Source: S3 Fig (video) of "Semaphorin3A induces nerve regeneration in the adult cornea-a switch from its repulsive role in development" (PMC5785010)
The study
The authors test what Sema3A, a secreted axon guidance protein, does to mouse sensory neurons of different ages, using neurons cultured from dorsal root ganglia (DRG) and trigeminal ganglia, and injured mouse corneas.

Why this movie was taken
It is the live record of the embryonic part of the test. DRG neurons from E15 thy1-YFP mouse embryos were grown on laminin/poly-D-lysine with 50 ng/ml nerve growth factor (NGF) until, at about day 3, they had long neurites with growth cones. 50 ng/ml Sema3A was then added with NGF still present. The view is greyscale phase imaging with no fluorescent marker shown; it is one field, and the straight seams and brightness steps appear to be joins between mosaic tiles. Frames are 15 min apart. The text says Sema3A was added four hours after imaging began, but it is not stated whether the file includes that period, and the frames shown carry no clock, addition mark or scale bar.

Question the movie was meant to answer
Do the neurites and growth cones of embryonic DRG neurons change in shape, length or position when Sema3A is added, and if so, when and how?

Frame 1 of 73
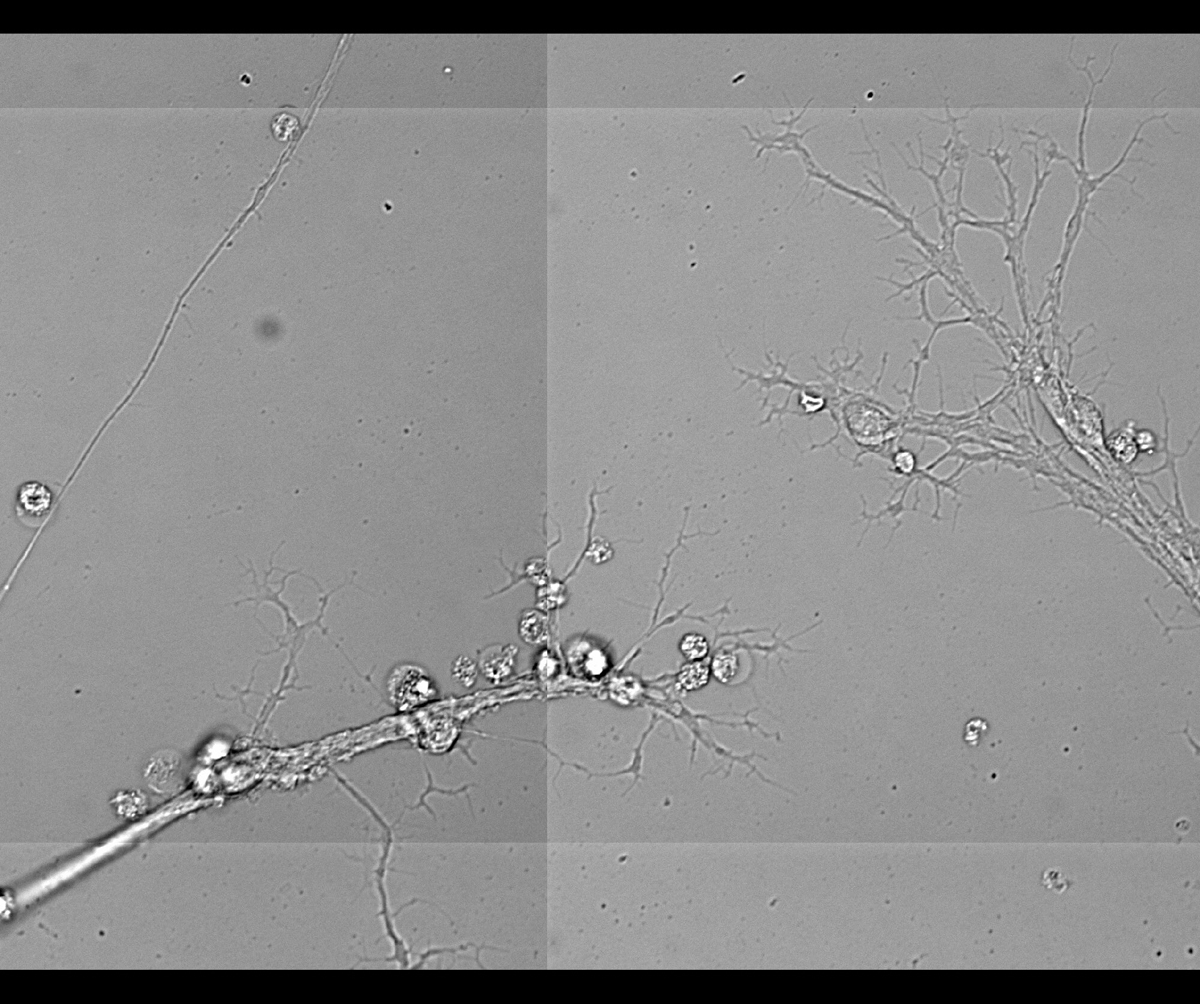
These embryonic sensory neurons have extended long axons that travel together in bundles and splay into branched arbors on the laminin. At the two bundle ends, fine branches carry small, spiky growth cones with many filopodia, and side branches also leave the lower bundle. Laminin gives adhesion through integrins, while NGF acting on TrkA supports survival and growth. In a growth cone, actin assembly pushes filopodia and lamellipodia forward, adhesions hold against the rearward pull of myosin, and microtubules advance behind to consolidate new axon.

The lower bundle becomes straight, smooth and bright near its base, suggesting a cable under tension and probably lifted off the substrate, so the arbors may be acting as anchors. The long solitary neurite is also straight, with almost no branches. Rounded, granular cells along the bundles are probably unspread or dying cells, and the larger oval bodies may be neuronal somata or support cells; without a marker I cannot tell.

Sema3A tests this balance. In other embryonic DRG work it binds neuropilin-1 with plexin-A co-receptors, dismantles growth-cone actin and weakens adhesion, causing collapse and sometimes retraction. Here the growth cones are still spread, with no general collapse, but one frame cannot show whether they are advancing or whether Sema3A is already present.

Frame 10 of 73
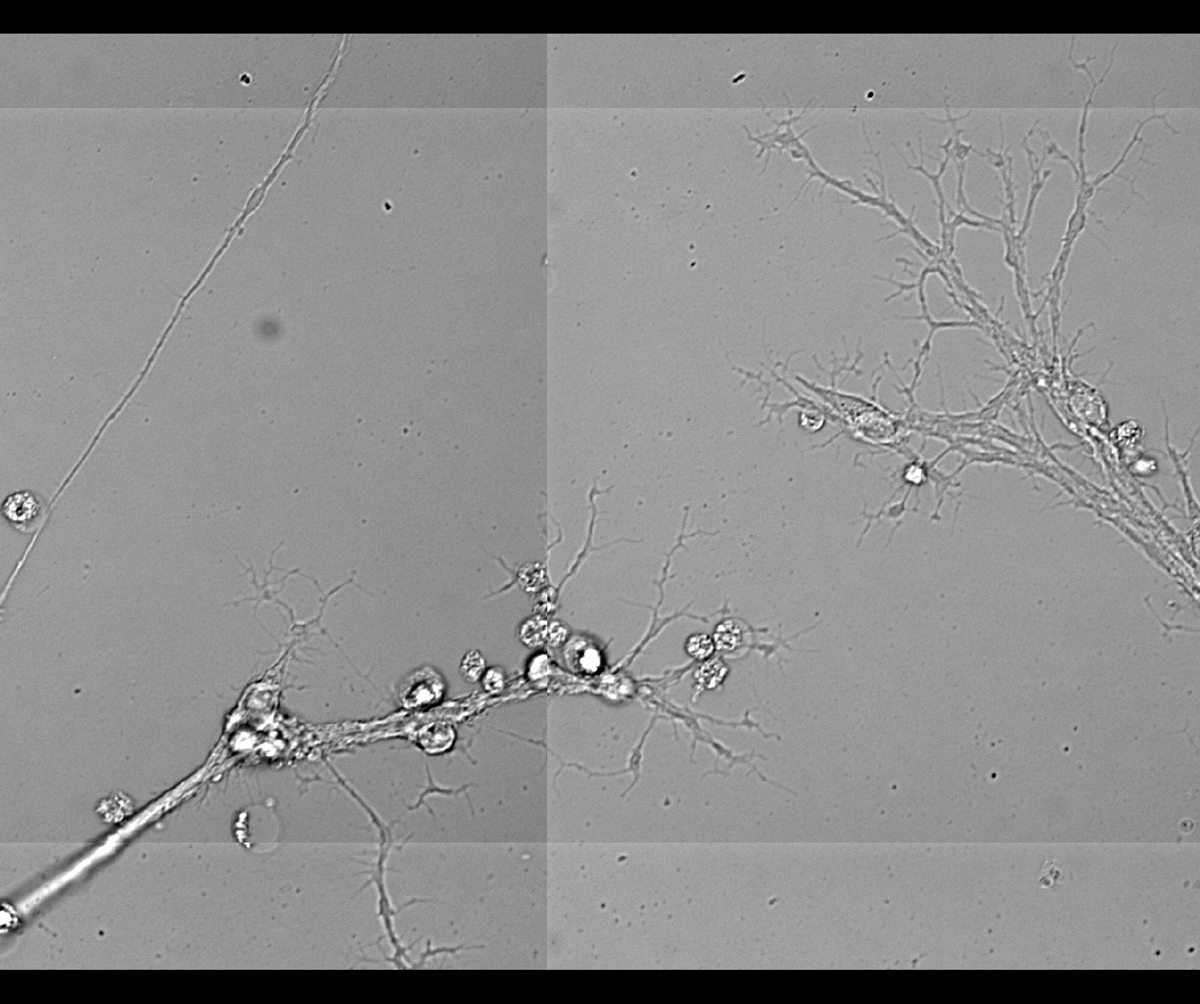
Over about two and a quarter hours the axon tips hold their ground while cells on the bundles move. The terminal branches of both arbors end almost where they did, still bearing filopodia, so the growth cones are spread but show little net advance, perhaps because actin assembly and rearward flow are nearly balanced.

On the lower bundle, an oval cell gradually shifts onto the base of a side branch and the bundle bends toward it, leaving a kink beside the bright cell cluster. The cell is probably pulling through its own adhesions, or the side branch is transmitting tension to a loosely attached cable. In the other arbor, an oval cell late in the interval stretches a tapered process toward the branch tips. Both behave like migrating glia, probably Schwann cell precursors.

If the file includes the baseline, Sema3A is not yet present; if not, it has caused no general collapse so far.

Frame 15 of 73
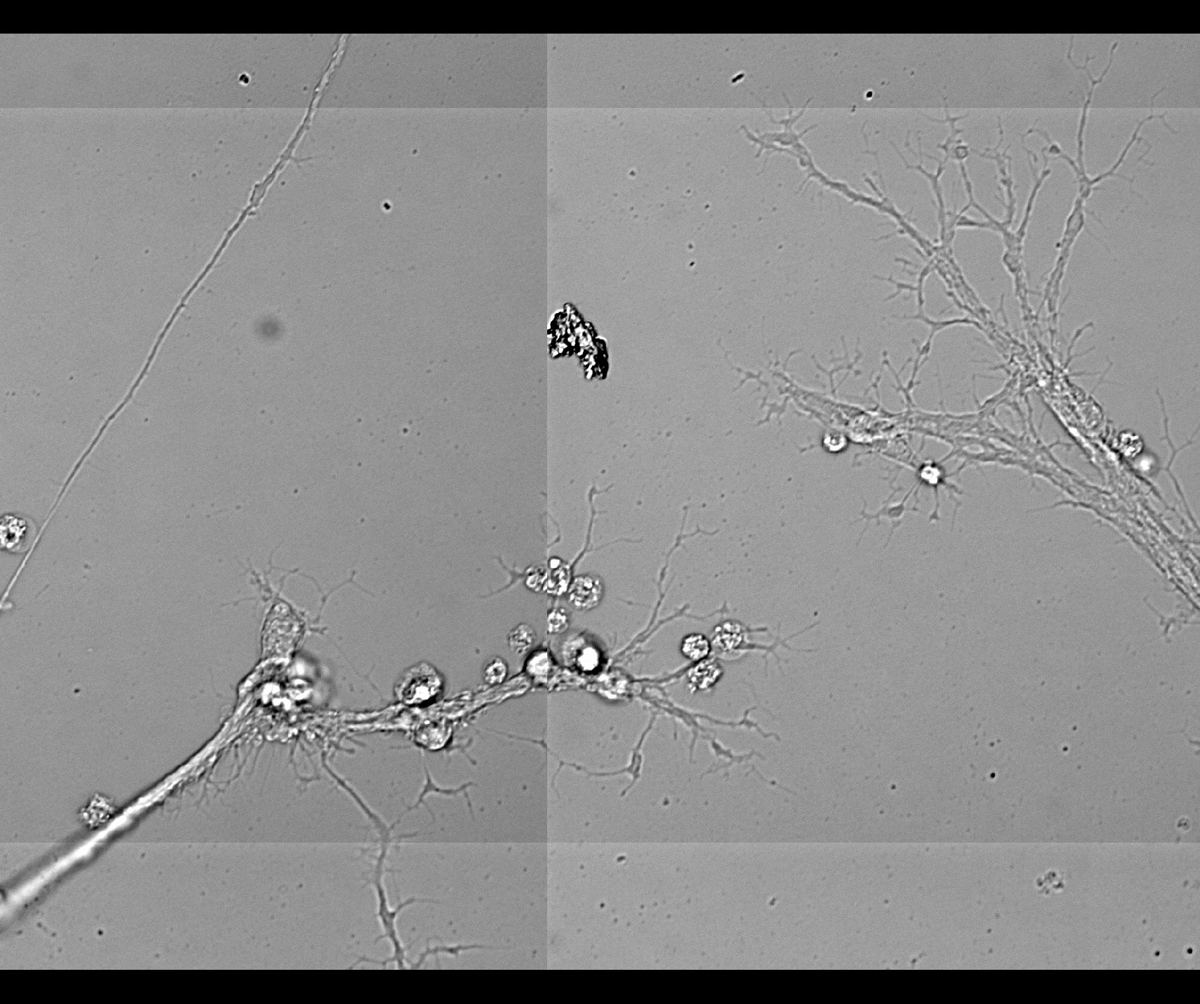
The oval cell at the kink climbs from the lower bundle onto its small side arbor, and the bundle is drawn further after it. Over these 75 minutes the cell elongates and advances toward the arbor's branches, while the bright rounded cells shift with the bend. The arbor's tips stay put, so their adhesions probably serve as an anchor. This supports traction by the cell, tension in the side branches, or both. Fine threads now fan from the bundle's trailing side, probably retraction fibres still stuck to laminin, although new filopodia could look similar.

The axons themselves change little: both large arbors keep spiky tips with almost no net advance. The thin neurite beside the upper arbor also keeps its tip in place; a cell process that had spread along it withdraws within the interval, leaving it bare. Local bundle displacement without tip withdrawal is not a Sema3A-type collapse. If filming began with the baseline, Sema3A is still about half an hour away.

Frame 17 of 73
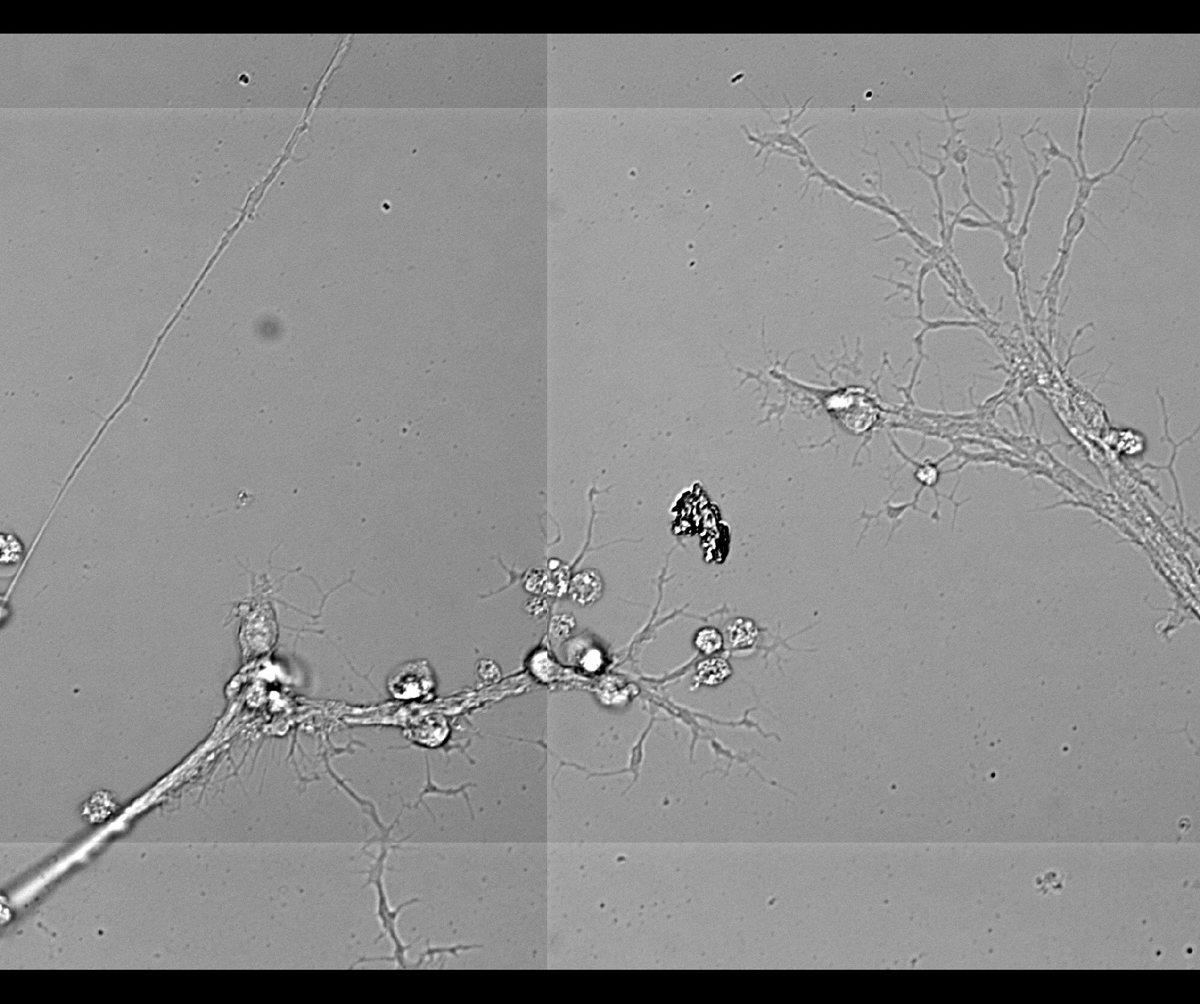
The axon tips still hold their ground while the cells riding on the bundles keep changing shape. At the lower bundle's kink, the oval cell shifts sideways toward the bundle's base rather than further toward the tips of its small arbor, and the kink and bright cells move with it. A granular cell on the straight segment nearby barely moves, so the whole cable is probably not sliding. Traction or a local tension imbalance fits better.

On the lower branch of the upper arbor, the flattened oval cell draws in and rounds, and its tapered process toward the tips withdraws, so the branch ahead now looks thinner. The small round cell that lay beside it shifts onto its leading end and shines brightly there, so the brightness belongs to the neighbour. The oval cell is probably contracting after weakening its adhesions. Entry into mitosis or early death remain possible.

The terminal branches keep their filopodia, so this local rounding is not growth-cone collapse. If the file began with the baseline, Sema3A is due about now, making these positions a useful reference.

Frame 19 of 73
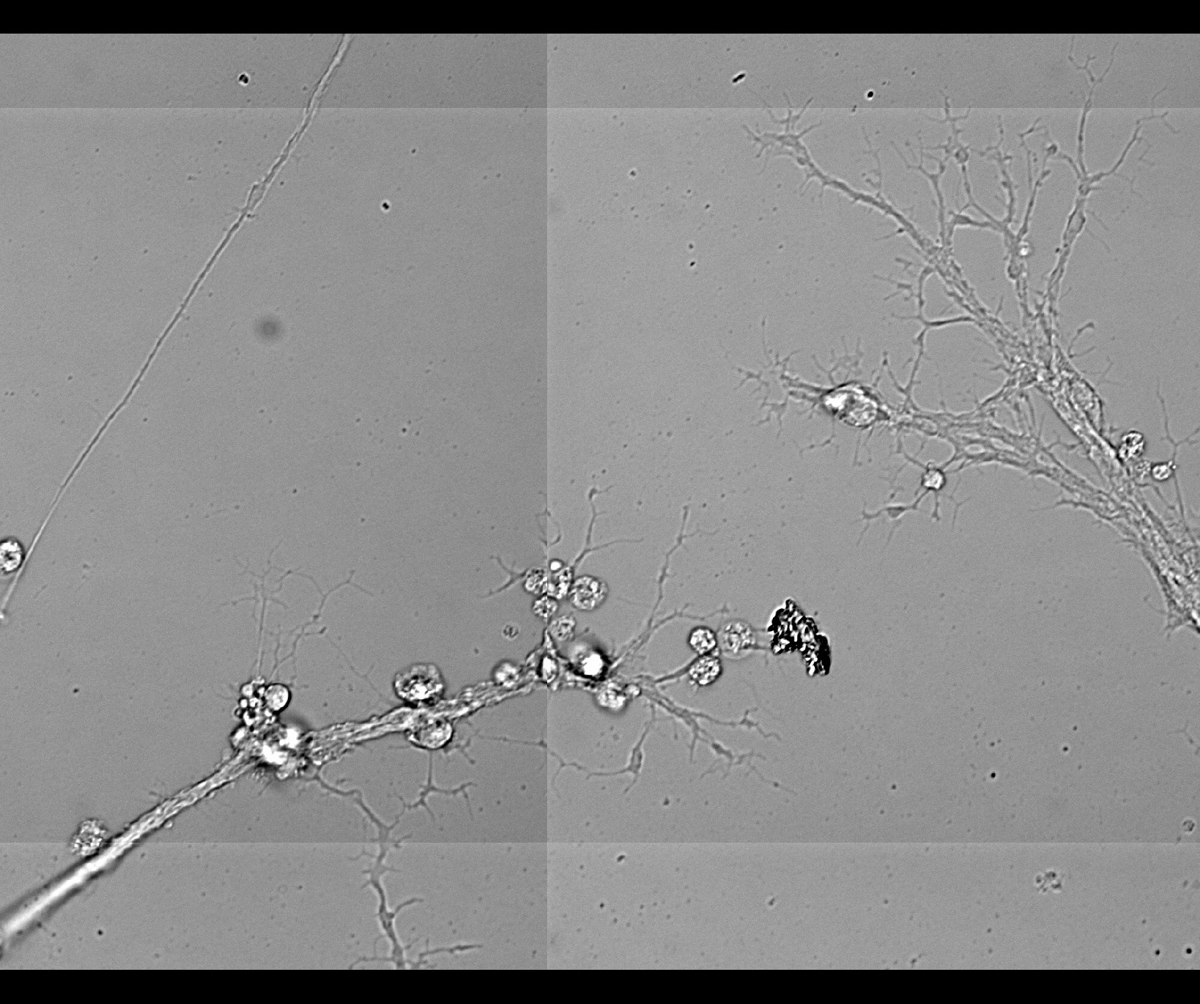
The kink in the lower bundle gives way as the oval cell that had spread along its small arbor loses its shape. The cell is still elongated 15 minutes into the interval. By the end, a tight cluster of small round bodies sits at the bundle in its place, and the bundle has sprung back to a straighter course. This supports the cell as a main source of the sideways pull. It probably lost adhesion and blebbed, as in apoptosis, although abrupt contraction could look similar. The bundle returns over the fringe of fine threads, which fits retraction fibres marking its earlier position.

The arbor's thin branches stay stretched out with their tips in place, so the axons outlast the cell's collapse. At the lower bundle's end, one of the two bright, rounded cells begins to flatten into a spindle, so rounded cells here can still spread. In the upper arbor, the small bright body comes apart from the rounded oval cell and then overlaps it again, as a loose neighbour would.

Growth cones elsewhere keep their filopodia. If the baseline is included, this comes within 30 minutes of Sema3A, but one cell cannot show cause.

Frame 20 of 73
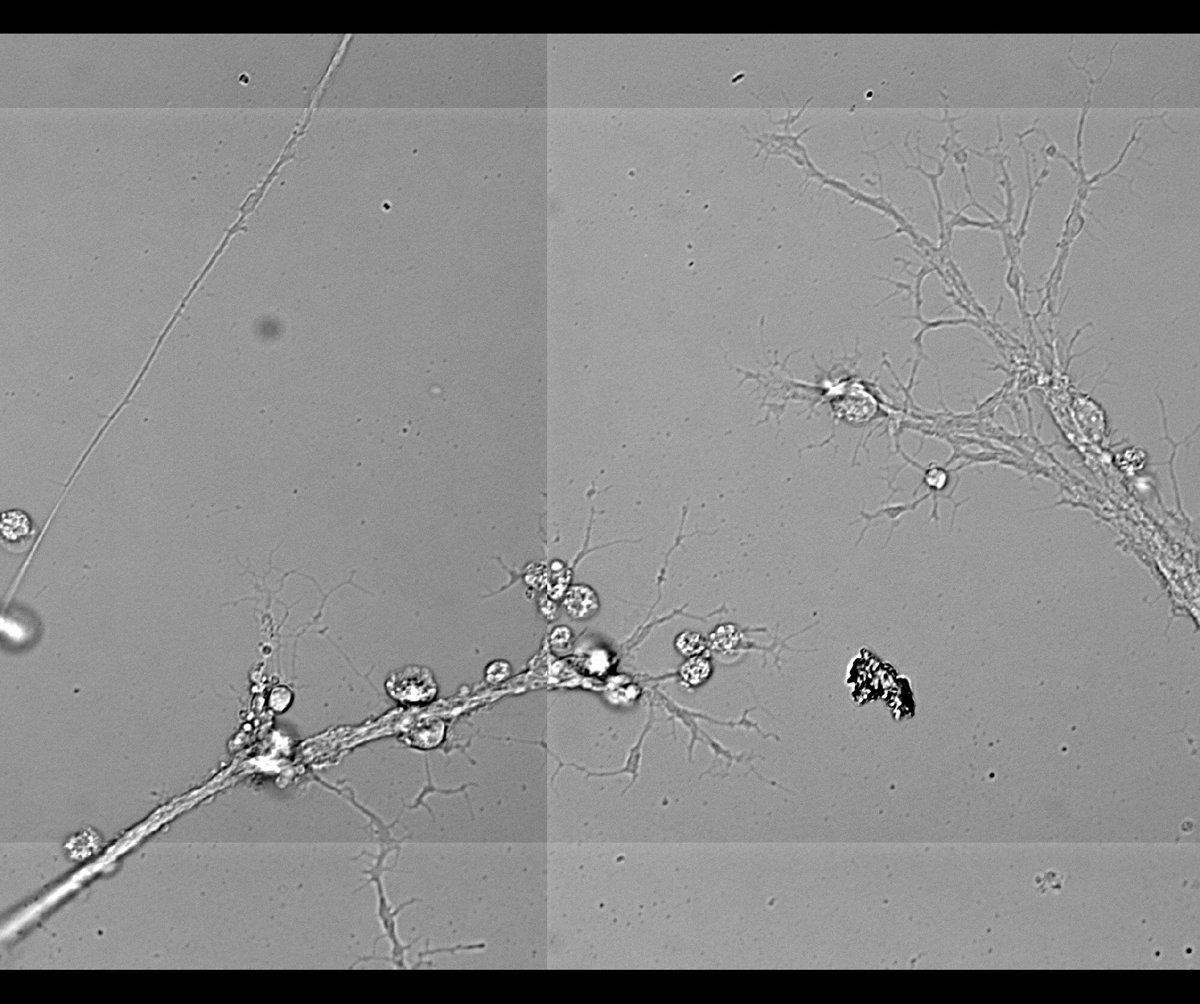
The axon arbors keep their footing while a cell re-spreads at the lower bundle's end. The rounded cell that had begun to flatten there becomes a low, triangular cell pressed onto the axons, which is how a migrating glial cell regains adhesion after rounding. Loose round cells shift as well, and a clump of debris that has been drifting across the field for over an hour moves clear of a forward tip that still has filopodia. These shifts are no larger than in earlier intervals, so they give no sign of when Sema3A was added.

The collapsed cell at the former kink now lies as a string of small bodies along its arbor's stem. This favours apoptotic fragmentation over simple contraction. Farther up the upper arbor's bundle, the oval cell becomes rounder and moves slightly toward the bundle's base.

One branch of the lower bundle's end arbor is reduced to a thin strand behind its terminal knob, perhaps because it is thinning or starting to withdraw. Most other tips have not moved, so there is no general growth-cone collapse yet.

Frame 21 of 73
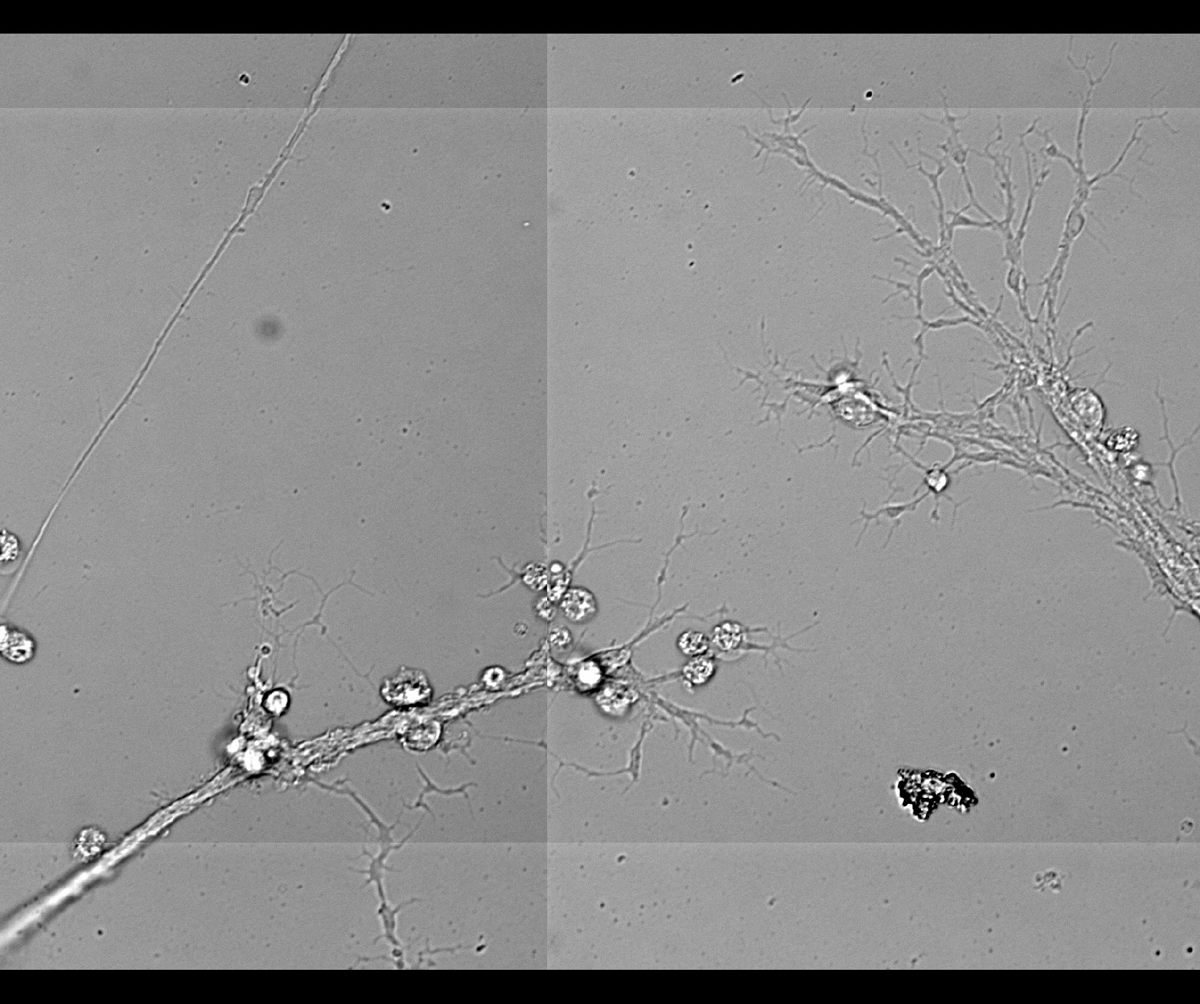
The axon tips still hold while cells spread over the roots of the lower arbor's branches. A second flat cell now emerges beside the remaining bright rounded cell and reaches along the base of the upper branches, so these cells use the axons as tracks. The segment leading to the thinning branch's terminal knob is still only a fine strand, and the downward branch is narrow close to the bundle. Their tips do not recoil, so distal adhesions are probably still bearing load. Thinning under tension or early withdrawal could do this.

At the former kink, the string of fragments along the side arbor's stem shortens and gathers at the bundle, while most fine branches stay attached. This fits continued breakdown of that cell. Rounded cells on the upper arbor also shift position.

If filming included the baseline, Sema3A has been present for about an hour. In other NGF-fed mouse embryonic DRG cultures, growth cones withdraw first and the axons then retract gradually over about three hours (PMC2217550). Here the persistent filopodia show no general collapse, so either the response is slow or Sema3A is not yet present.

